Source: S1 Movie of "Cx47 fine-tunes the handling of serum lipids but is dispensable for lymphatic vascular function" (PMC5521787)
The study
Cx47 gene mutations are associated with lymphedema in patients. The authors compare mice lacking Cx47 with Cx47-expressing mice to ask whether it matters for the form and function of lymphatic vessels and for serum lipids.

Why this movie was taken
It is the example recording from a control animal, Cx47+/+ Prox1tg/+, which has normal Cx47. The Prox1 transgene makes lymphatic vessels fluorescent (mOrange2, shown in red). The mouse is sedated and, according to the methods, the collecting vessel draining the inguinal lymph node is filmed by intravital fluorescence stereomicroscopy; vessel diameter is followed by video analysis. Single panel. The white bar is a scale bar, but its length is not stated. No clock is printed and the frame interval is not given; the file has 2057 frames but only about 206 distinct images, so many frames are repeats.

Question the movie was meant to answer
Does the width of the vessel stay the same or change over time in a control mouse, and if it changes, how much, how often and where?

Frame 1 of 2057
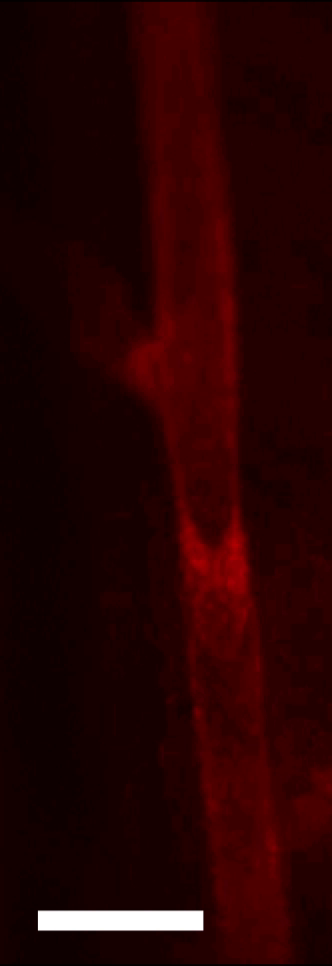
A collecting lymphatic vessel, the duct that moves lymph at the inguinal node, is seen through its endothelium, because the Prox1 reporter marks lymphatic endothelial cells. The two walls appear as brighter edges where the endothelium is viewed along its depth, with the lumen between them. Partway along, a strongly fluorescent V- or U-shaped structure spans the lumen. It is almost certainly an intraluminal valve, since valve-forming endothelial cells are known to be rich in Prox1 (PMC10915029). A tributary joins nearby, and its bright base may hold another valve.

In collecting vessels generally, unlabelled muscle cells around the endothelium depolarise together and squeeze each segment between valves (a lymphangion), while valves limit backflow. Gap junctions couple cells in the wall. Cx47 is among the connexins expressed in valve endothelium (PMC12448487), so its loss could plausibly affect valves or pumping. This control, with normal Cx47, sets the baseline for the diameter measurements.

For now the vessel is open, with smooth, nearly parallel walls about half a scale bar apart, modestly narrower at the valve. No local constriction is evident, but one frame cannot tell whether the muscle is relaxed, evenly contracted along the vessel, or simply not pumping.

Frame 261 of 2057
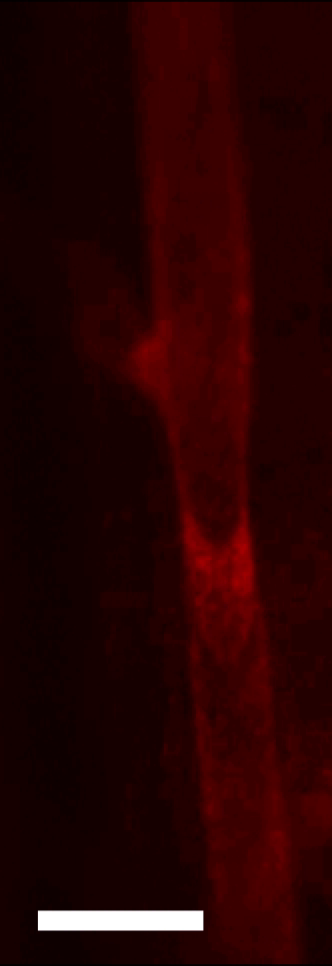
The vessel is pumping: its muscle cells, unlabelled here, are almost certainly contracting and relaxing in rhythm and carrying the endothelium with them. Starting narrow, the segment beside the tributary widens by nearly half, narrows by about 30%, refills to its widest, narrows once more, and is widening again now, about a quarter wider than at the start. The first frame was therefore near systole.

The segments on both sides of the valve narrow and widen together at this sampling, consistent with electrical coupling along the muscle layer, though a fast travelling wave could be missed. The valve region changes least, perhaps because muscle is sparser at valve sinuses than elsewhere (PMC10915029). The Prox1-positive walls look brighter when narrow, which fits compaction of the endothelium rather than new reporter expression.

The bright tributary base changes shape with each stroke: it flattens into a compact wedge when the main vessel is full and spreads when the vessel contracts, probably because the moving wall deforms the branch mouth.

The change reverses repeatedly while the valve stays nearly in place, so tissue drift cannot explain it. Valve opening and lymph flow direction remain unresolved, as does absolute frequency without a clock.

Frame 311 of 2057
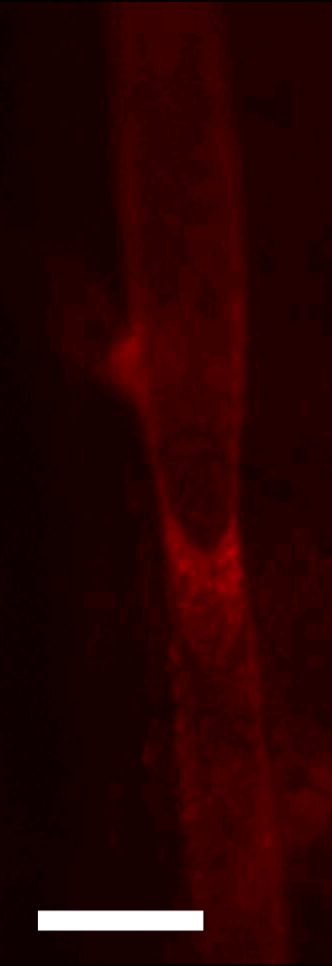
The vessel is in diastole: its muscle cells are probably relaxing while lymph fills the lumen and pushes the wall outward. No contraction interrupts this interval. Beside the tributary the lymphangion grows about a fifth wider, most of it by just past the middle of the interval and then more slowly, as expected when a filling vessel meets a wall that stiffens with stretch. The segment beyond the valve also widens, though less, so the two still relax together at this sampling.

The valve region spreads only slightly, about a tenth, so it still moves least. The leaflet edge keeps its U shape, so I cannot tell whether the valve is open or which way lymph is moving.

Late in the interval the whole vessel, tributary and valve included, shifts sideways as one body. The walls also separate from each other about equally on both sides of the valve's midline, so the widening is real and is not made by the shift.

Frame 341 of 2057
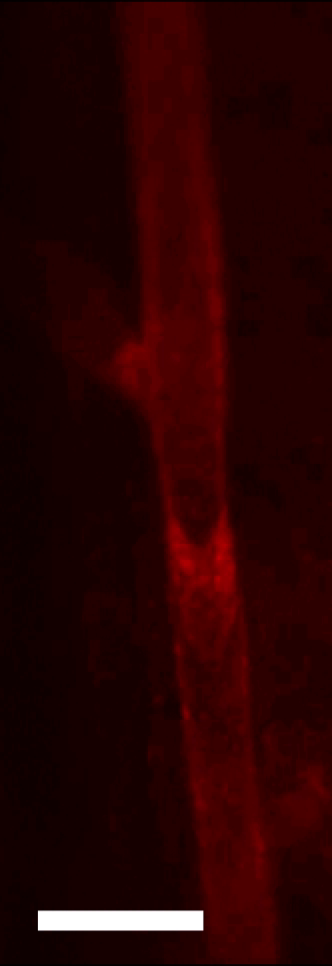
The vessel is in systole: its muscle cells, almost certainly depolarised together, are squeezing the lymph taken in during the last filling. After a last brief widening, the lymphangion beside the tributary loses about a third of its diameter. Were its cross-section round, that would cut its area by more than half, a strong stroke. Both walls move inward by similar amounts relative to the valve, so sideways drift cannot explain it.

The squeeze is one continuous movement, fastest in the middle and slowing as the vessel nears its narrowest, with most of the loss made in two or three successive images.

The segment beyond the valve narrows simultaneously, by about a fifth, with no visible delay between them. In other mouse vessels such spread relies mainly on Cx45 between muscle cells (PMC7600536). The same study found some Cx47 message in purified muscle cells too, so Cx47 may not be purely endothelial.

The valve region narrows too, though less. Its leaflets keep their U-shaped edge, so ejection direction remains unseen. The Prox1-positive walls brighten again as they narrow, supporting compaction.

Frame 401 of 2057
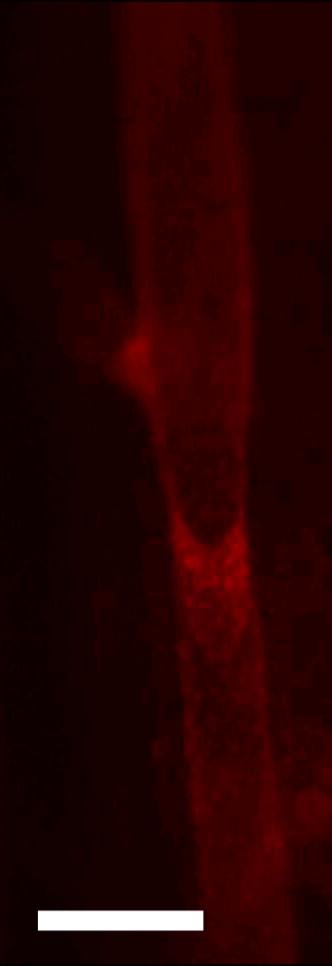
The vessel completes its stroke and refills: its muscle cells hold the contraction briefly, then relax, and returning lymph probably stretches the wall. For roughly the first third of the interval the lymphangion beside the tributary stays at its narrowest. It then widens by almost half, quickly at first and more slowly toward the end, as in the last diastole, so filling is nearly complete. The brief hold would fit the plateau of a lymphatic muscle action potential, recorded in rat lymphatics (PMC10492848), though voltage is not measured here.

The segment beyond the valve relaxes over the same period but by only about a fifth, so timing is shared while amplitude is not. The whole vessel also shifts sideways; relative to the valve, both walls beside the tributary move outward about equally, so the branch does not visibly tether its own side.

The valve region widens modestly and the Prox1-positive leaflet edge rounds from a V toward a U. Stretching of the valve's attachment could explain this without the valve opening or closing. The walls dim again as they stretch, as compaction predicts.

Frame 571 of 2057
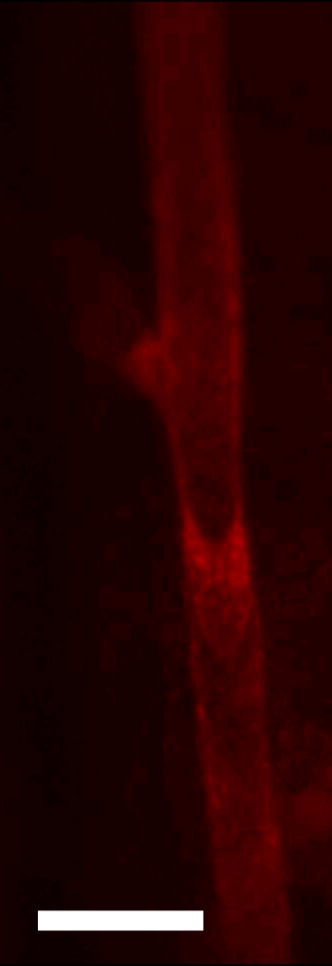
The vessel pumps twice here: its muscle cells almost certainly fire two separate contractions with a refill between them. Beside the tributary, the lymphangion widens only slightly more, then narrows by about a third, refills and narrows again. Each squeeze is quicker than the refill, taking about half as long, as expected if active shortening alternates with relaxation and passive filling.

The second stroke starts 5–10% narrower but ends at about the same width, so it probably ejects less. Lower filling could explain this. Successive narrow states lie roughly 110 file frames apart, which suggests a regular pacemaker, but not a rate in seconds.

Beyond the valve, the wall follows in step with smaller strokes; the valve region narrows by about 15%, and flow direction remains unseen. Allowing for sideways shift of the whole vessel, both walls beside the tributary close in by similar amounts, as a ring of muscle shortening evenly around the lumen would do.

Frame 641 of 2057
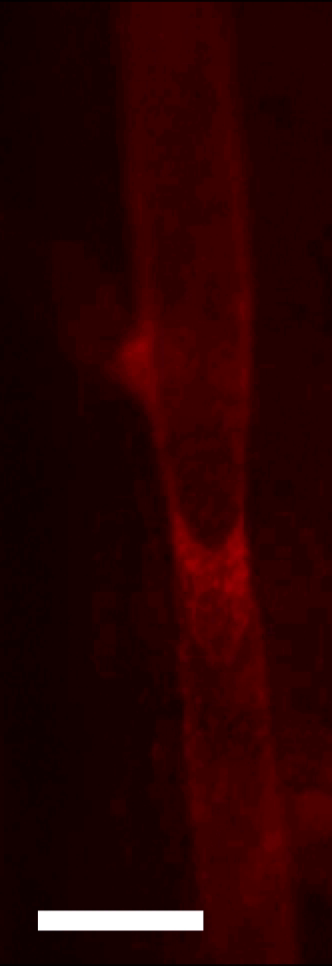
The vessel finishes its second stroke and refills: its muscle cells probably stay contracted briefly, then relax, letting lymph pressure and wall recoil open the lumen. Beside the tributary, the lymphangion stays near its narrowest for about the first third of the interval, then widens by roughly 45%, fast at first and then ever more slowly. This repeats the hold seen in earlier strokes, so a brief contracted plateau looks like a regular part of the cycle, though its electrical basis is still a guess. Filling has almost levelled off by the end.

Beyond the valve, the vessel relaxes over the same period by about a quarter, again less than its neighbour, so the amplitude difference between the segments persists. The valve region widens by only about 15–20%. The Prox1-positive leaflet edge broadens but stays U-shaped, leaving flow direction unseen. Relative to the valve, the two walls move outward equally; the whole vessel's sideways shift makes the tributary side appear to move most and carries the branch base with it.

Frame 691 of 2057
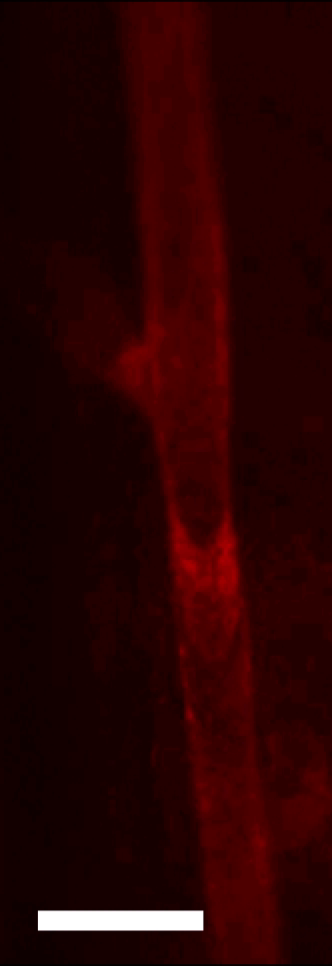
The vessel completes another stroke: its muscle cells stay relaxed briefly, then contract, almost certainly on the next pacemaker firing. Beside the tributary, the lymphangion stays near its widest for the first third of the interval. It then loses about 30% of its diameter, most of it in the middle third, and changes little at the end, probably entering another contracted hold. This narrow state comes roughly 110–120 file frames after the last, supporting a steady rhythm whose rate in seconds remains unknown.

Beyond the valve, the vessel narrows in step by about a fifth, without a visible delay, while the valve region closes in by about 15%. The Prox1-positive leaflet edge tightens, but flow direction remains unseen. The whole vessel shifts sideways with this stroke, so the wall opposite the tributary appears to move most. Relative to the valve, both walls come in by broadly similar amounts, so the squeeze itself looks even around the lumen.

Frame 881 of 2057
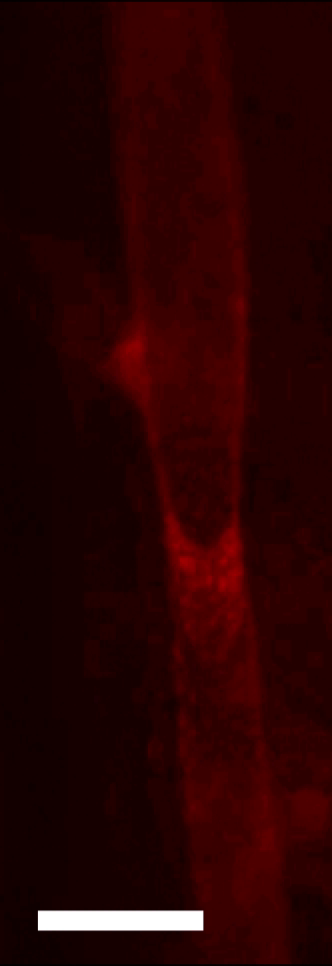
The vessel completes one more full cycle and refills again: its muscle cells almost certainly relax, fire one contraction, then relax once more. Beside the tributary, the lymphangion holds near its narrowest, widens by about 45%, narrows by about 30% and holds again. It then widens to about its previous maximum or slightly more, so this stroke starts and ends at similar widths without progressive loss of filling. Narrow states fall about 130 file frames apart here, slightly longer than before.

The two refills differ in speed: the first takes nearly twice as long as the second, while the squeeze stays quick, in about 15 file frames. The slow refill stretches this beat, so filling, which depends on lymph supply and wall recoil, varies more than contraction does. Even the faster refill is slower than the squeeze.

Beyond the valve, the wall follows in step, ending about a quarter wider, while the valve region widens by about a fifth. The same bright patches of Prox1-positive endothelium spread apart and draw together with each cycle, which supports passive stretch and compaction rather than changing reporter expression. Valve opening and flow direction remain unseen.

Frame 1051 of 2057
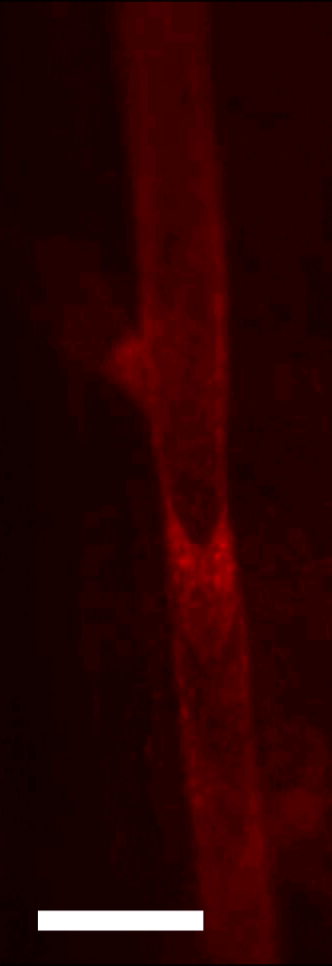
The vessel pumps twice more: its muscle cells almost certainly fire two contractions with one refill between them. Beside the tributary, the lymphangion stays near its widest at first, loses about 30% of its diameter in a fast squeeze, holds, then refills over a longer time before a second fast squeeze, which is still under way at the end. The strokes come roughly 125 file frames apart.

The first of these squeezes stops slightly wider than earlier ones did, and the refill that follows then peaks about a tenth below the previous one. Less complete emptying followed by a smaller fill could both reflect a higher pressure downstream or a weaker contraction, but neither is measured. The second squeeze's final width cannot be judged until it ends.

Beyond the valve, the vessel follows in step and is about 15% narrower at the end than at the start, with the valve region narrower by a similar fraction. The Prox1-positive leaflet edge tightens from U toward V, but lymph flow direction remains unseen.

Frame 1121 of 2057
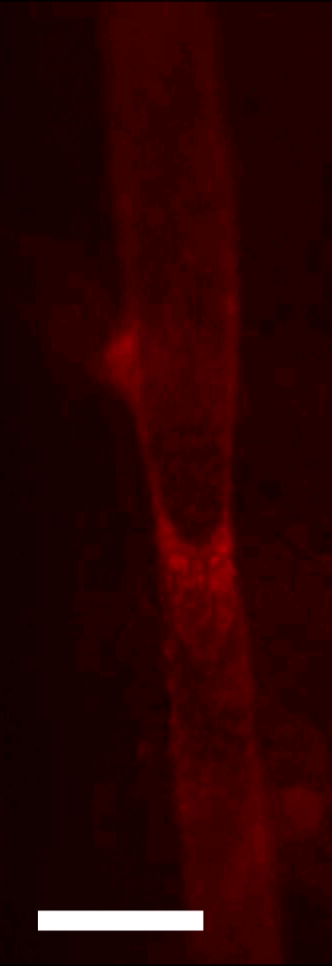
The vessel finishes its stroke, then refills: its muscle cells almost certainly shorten further, hold the contraction, and relax so that lymph can stretch the lumen open. Beside the tributary, the lymphangion first narrows by another 10–15% and stays there until roughly a third of the interval has passed. Having started from a smaller fill, this squeeze ends clearly tighter than the one before it, the tightest so far.

From its narrowest, the lymphangion widens by more than half, which would more than double its area if round. The widening slows toward the end, so filling is nearly complete; both walls separate equally relative to the valve, so sideways shift cannot explain it.

Beyond the valve, the vessel widens in step by about 30% from its narrowest, and the valve region by about a quarter at the leaflet arms, less farther into the valve. The Prox1-positive leaflet edge rounds from V to U again, which fits passive stretch, but does not reveal whether the valve is open.

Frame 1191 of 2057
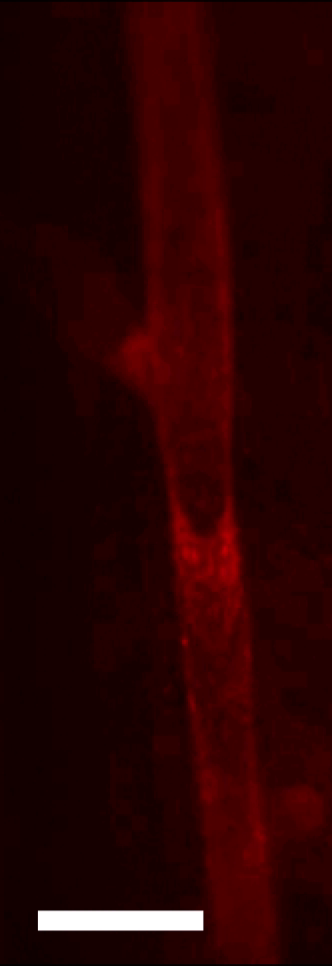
The vessel ends a diastolic pause and makes another stroke: its muscle cells stay relaxed for about half the interval, then contract, almost certainly on the next pacemaker firing. Beside the tributary, the lymphangion widens only a few percent more, to one of its widest states. It then loses roughly 30% of its diameter over about three successive images, as quickly as in earlier squeezes, so the contraction speed looks steady from beat to beat.

This squeeze begins about 120 file frames after the last, close to the earlier spacing. It starts from a fuller vessel than the last stroke did, yet leaves the lumen about a tenth wider at its narrowest, so a large fill is followed here by less complete emptying, the reverse of the beat before.

Beyond the valve, the vessel narrows in step by about a quarter, without visible delay, while the valve region closes in by about 15%. The Prox1-positive endothelium brightens as it compacts. The leaflet edge tightens but stays U-shaped, leaving flow direction unseen.

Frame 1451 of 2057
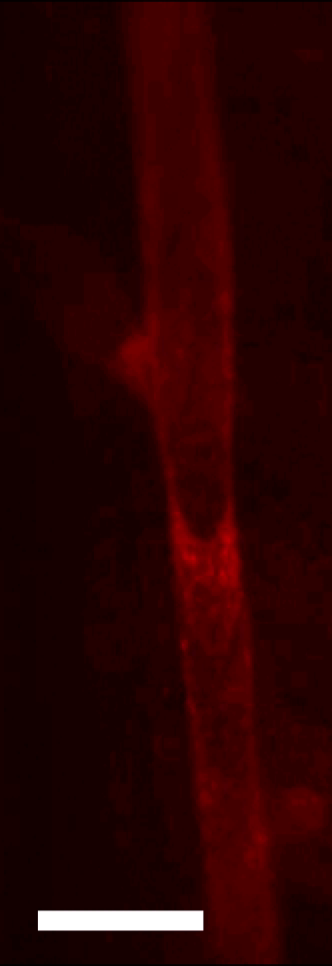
The vessel keeps pumping: its muscle cells almost certainly relax, fire, relax, fire again and begin to relax once more. Beside the tributary, the lymphangion widens by nearly 30%, narrows by about a quarter or slightly more as both walls move inward, then widens by half to nearly its earlier maximum. It narrows again by nearly 30%, holds, and is just beginning to refill. Successive narrow states lie about 110–120 file frames apart.

The beats now alternate. The smaller fill is squeezed to a tight lumen, the next, larger fill to one about a tenth wider, repeating the order of the previous two strokes. A stroke that empties less completely could leave less room for the next fill, but why the muscle alternates is not shown.

Beyond the valve, the vessel follows in step by about a quarter, with little sign of this alternation, while the valve region changes by only about 15%.

The Prox1-positive tributary base, as in earlier strokes, is brighter and more compact when the main vessel is wide, opposite to the main walls. The bulging lymphangion may compress or tilt the branch mouth; whether a valve there closes is unseen.

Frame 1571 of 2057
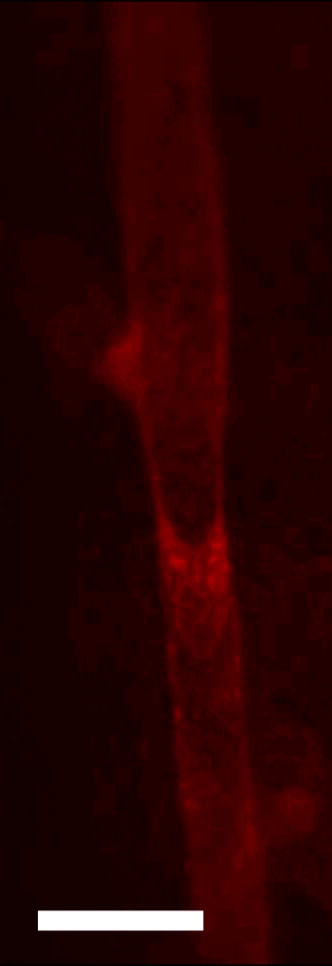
The vessel completes another pumping cycle: its muscle cells almost certainly relax, pause, contract once and relax again. Beside the tributary, the lymphangion first widens by nearly a fifth and stays wide briefly, at a peak clearly below the last one. It then loses nearly 30% of its diameter, most of it within two or three successive images, and closes to one of its tightest states. It stays near that width for a short contracted hold, as in other strokes, before widening again by about a third.

This small fill with a tight squeeze follows a large fill with a looser one, so the beat-to-beat alternation continues. The narrow state comes about 110 file frames after the last, within the earlier rhythm.

Beyond the valve, the vessel follows in step by about a quarter, while the valve region moves by roughly 15%. The Prox1-positive tributary base again compacts as the main vessel fills and spreads as it contracts, and at the tightest point a thin edge separates it from the main lumen. Sideways shift during the last refill moves the vessel and branch together, but the walls also separate. Flow direction remains unseen.

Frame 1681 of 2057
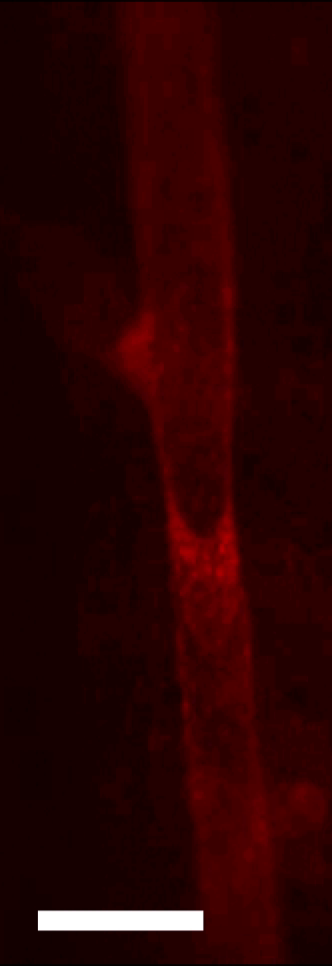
The vessel completes filling, pumps once and begins to refill: its muscle cells almost certainly stay relaxed while lymph tops up the lumen, then fire, hold briefly and relax. Beside the tributary, the lymphangion first widens by a little over a tenth. It stays wide for a while, loses roughly a quarter of its diameter, barely changes during a short hold, then widens by about a sixth. The hold fits the recurring contracted plateau.

The fill is larger than the last and the squeeze stops about a tenth wider, so the alternation of strokes holds for yet another beat. Both end frames catch similar partly refilled widths about 110 file frames apart, again matching the steady rhythm.

Beyond the valve, the vessel narrows with no resolvable delay, by about a quarter, while the valve region closes in by about 15%. The Prox1-positive leaflet edge sharpens toward a V, then rounds. The tributary base spreads during contraction and compacts as refilling begins, further supporting mechanical deformation. Flow direction remains unseen.

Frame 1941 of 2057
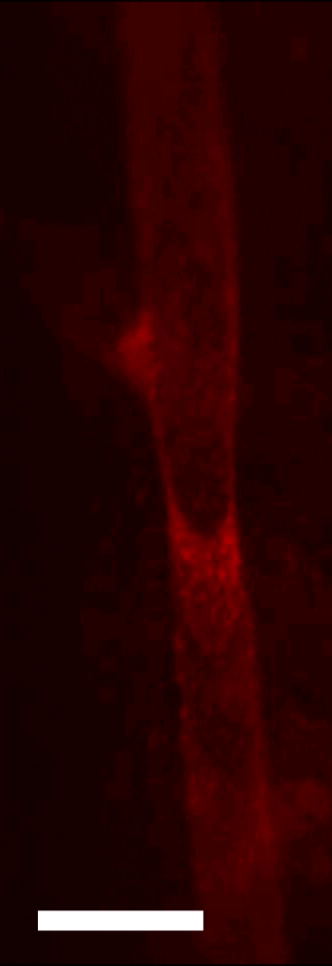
The vessel pumps twice more: its muscle cells almost certainly fire two contractions with a refill and diastolic pause between them. Beside the tributary, the lymphangion widens by about a tenth, loses nearly 30% of its diameter as both walls move inward, and refills by half over about 60 file frames. It stays wide for about 50 more, one of the longest pauses so far, narrows again by more than a quarter, then widens by about a fifth. The narrow states lie roughly 140 file frames apart, lengthened by that pause.

The smaller fill is again squeezed tight and the larger one less so. Each stroke now removes about 27–29% of the diameter, modestly less than the 30–35% of most early strokes, while the segment beyond the valve still narrows by a quarter or slightly less. The pump therefore shows at most a slight decline on the tributary side.

The valve region changes by about 15%. In both contractions the Prox1-positive tributary base spreads, and a thin edge separates it from the main lumen. This could be the branch mouth unfolding or a leaflet; flow direction remains unseen.

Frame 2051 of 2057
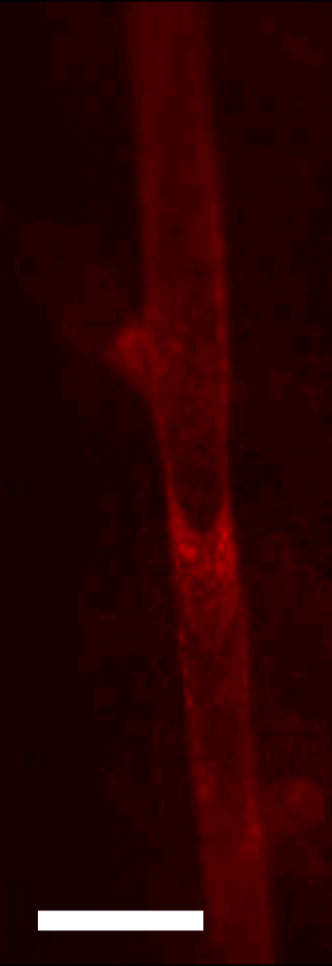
The vessel ends the recording with one more stroke. Its muscle cells almost certainly finish relaxing, rest through a diastolic pause, fire together and hold the contraction. Beside the tributary, the lymphangion widens by less than a tenth and stays wide for about half the interval. It then loses more than a quarter of its diameter within a few successive images and is almost unchanged at the end. This narrow state follows the last by roughly 140 file frames, so the last two beats are the slowest of the recording. The peak is again lower and the squeeze tighter than one beat before, which continues the alternation.

Beyond the valve, the vessel narrows in step by about a quarter and the valve region by about 15%, while the Prox1-positive tributary base spreads with the squeeze again.

In this control, then, width changes rhythmically, typically by 25–35% beside the tributary and least at the valve, in every beat and without failure of pumping. Rate in seconds, valve closure and flow direction remain unknown, and Cx47's role requires the knockout comparison.

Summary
A collecting lymphatic is a chain of small pumps: muscle cells around the endothelium contract in rhythm, and valves are known to limit backflow. Only the Prox1-positive endothelium is seen here, so muscle firing is inferred from wall movement.

The vessel is narrow at frame 1 and pumps throughout, making 17 complete strokes about 120 file frames apart (range roughly 110–140, longest at the end). Narrow states include those near frames 341, 571, 691, 1191 and 2051; frame 1051 catches a squeeze before its end. In each cycle the muscle squeezes quickly, stays contracted briefly, and relaxes as lymph refills the lumen about half as fast, as by frames 401, 641, 881 and 1121. The vessel often pauses wide before the next stroke. The segments on either side of the valve move together with no visible delay. From about frame 900 the strokes beside the tributary alternate: a larger fill is squeezed less tightly, the next, smaller fill more tightly. Pumping never fails, though strokes there shrink slightly. The same endothelial patches compact and spread with each stroke, so brightness follows stretch rather than reporter expression. The whole vessel also shifts sideways, but relative to the valve both walls close in almost equally.

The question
The width changes, repeatedly and reversibly. Beside the tributary, the lymphangion typically loses 25–35% of its diameter per stroke, from about 0.7 to 0.5 scale bar, or roughly half its area if round. The loss falls to about 20% just on the tributary side of the valve, 10–15% at the valve itself, and rises again to about 20–27% beyond it. Strokes recur every 110–140 file frames.

Frames 401 and 881 show the wide state, and 1 and 2051 the narrow one; 1451 is early in a refill.

The movie clearly answers whether, how much and where, but how often only partly, since rate in seconds and absolute size are unknown. One control animal cannot show what Cx47 does.

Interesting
1. The valve region moves least in every stroke, and amplitude grows with distance from it on both sides. Muscle is known to be sparser in valve sinuses, whose wall is more distensible than elsewhere (PMC10915029), so less active squeeze is a better guess than a stiff wall. I am confident of the pattern, not the cause. Passive pressure–diameter curves in calcium-free solution, plus muscle and matrix staining, would separate these.

2. The Prox1-positive tributary base compacts as the main vessel fills and spreads as it contracts, in strokes throughout the movie; a thin edge toward the main lumen shows best in the tightest squeezes. The filled lymphangion may press on or tilt the branch mouth, which might limit backflow into it. I am confident of the movement but unsure of a valve. Confocal imaging and injected tracer would test it.

3. Ten successive narrow states, from about frame 941 to 2033, alternate wider and tighter beside the tributary, and peak widths alternate with them, while the segment beyond the valve barely does. Incomplete emptying that limits the next fill, alternating outflow pressure, or alternating calcium release in muscle could explain it. I am fairly confident of the pattern but not of its cause, and it is one vessel. Pressure on both sides of the valve and muscle calcium imaging would test it.

4. Strokes include a contracted hold, and both segments contract without visible delay. This could reflect an action-potential plateau and strong muscle coupling across the valve; waves of 7–10 mm/s in other mouse lymphatics (PMC7600536) might well be too fast to see here. I am moderately sure of the hold, whose length in seconds is unknown. High-speed imaging of muscle calcium or voltage, with muscle Cx45 deletion, would test both.

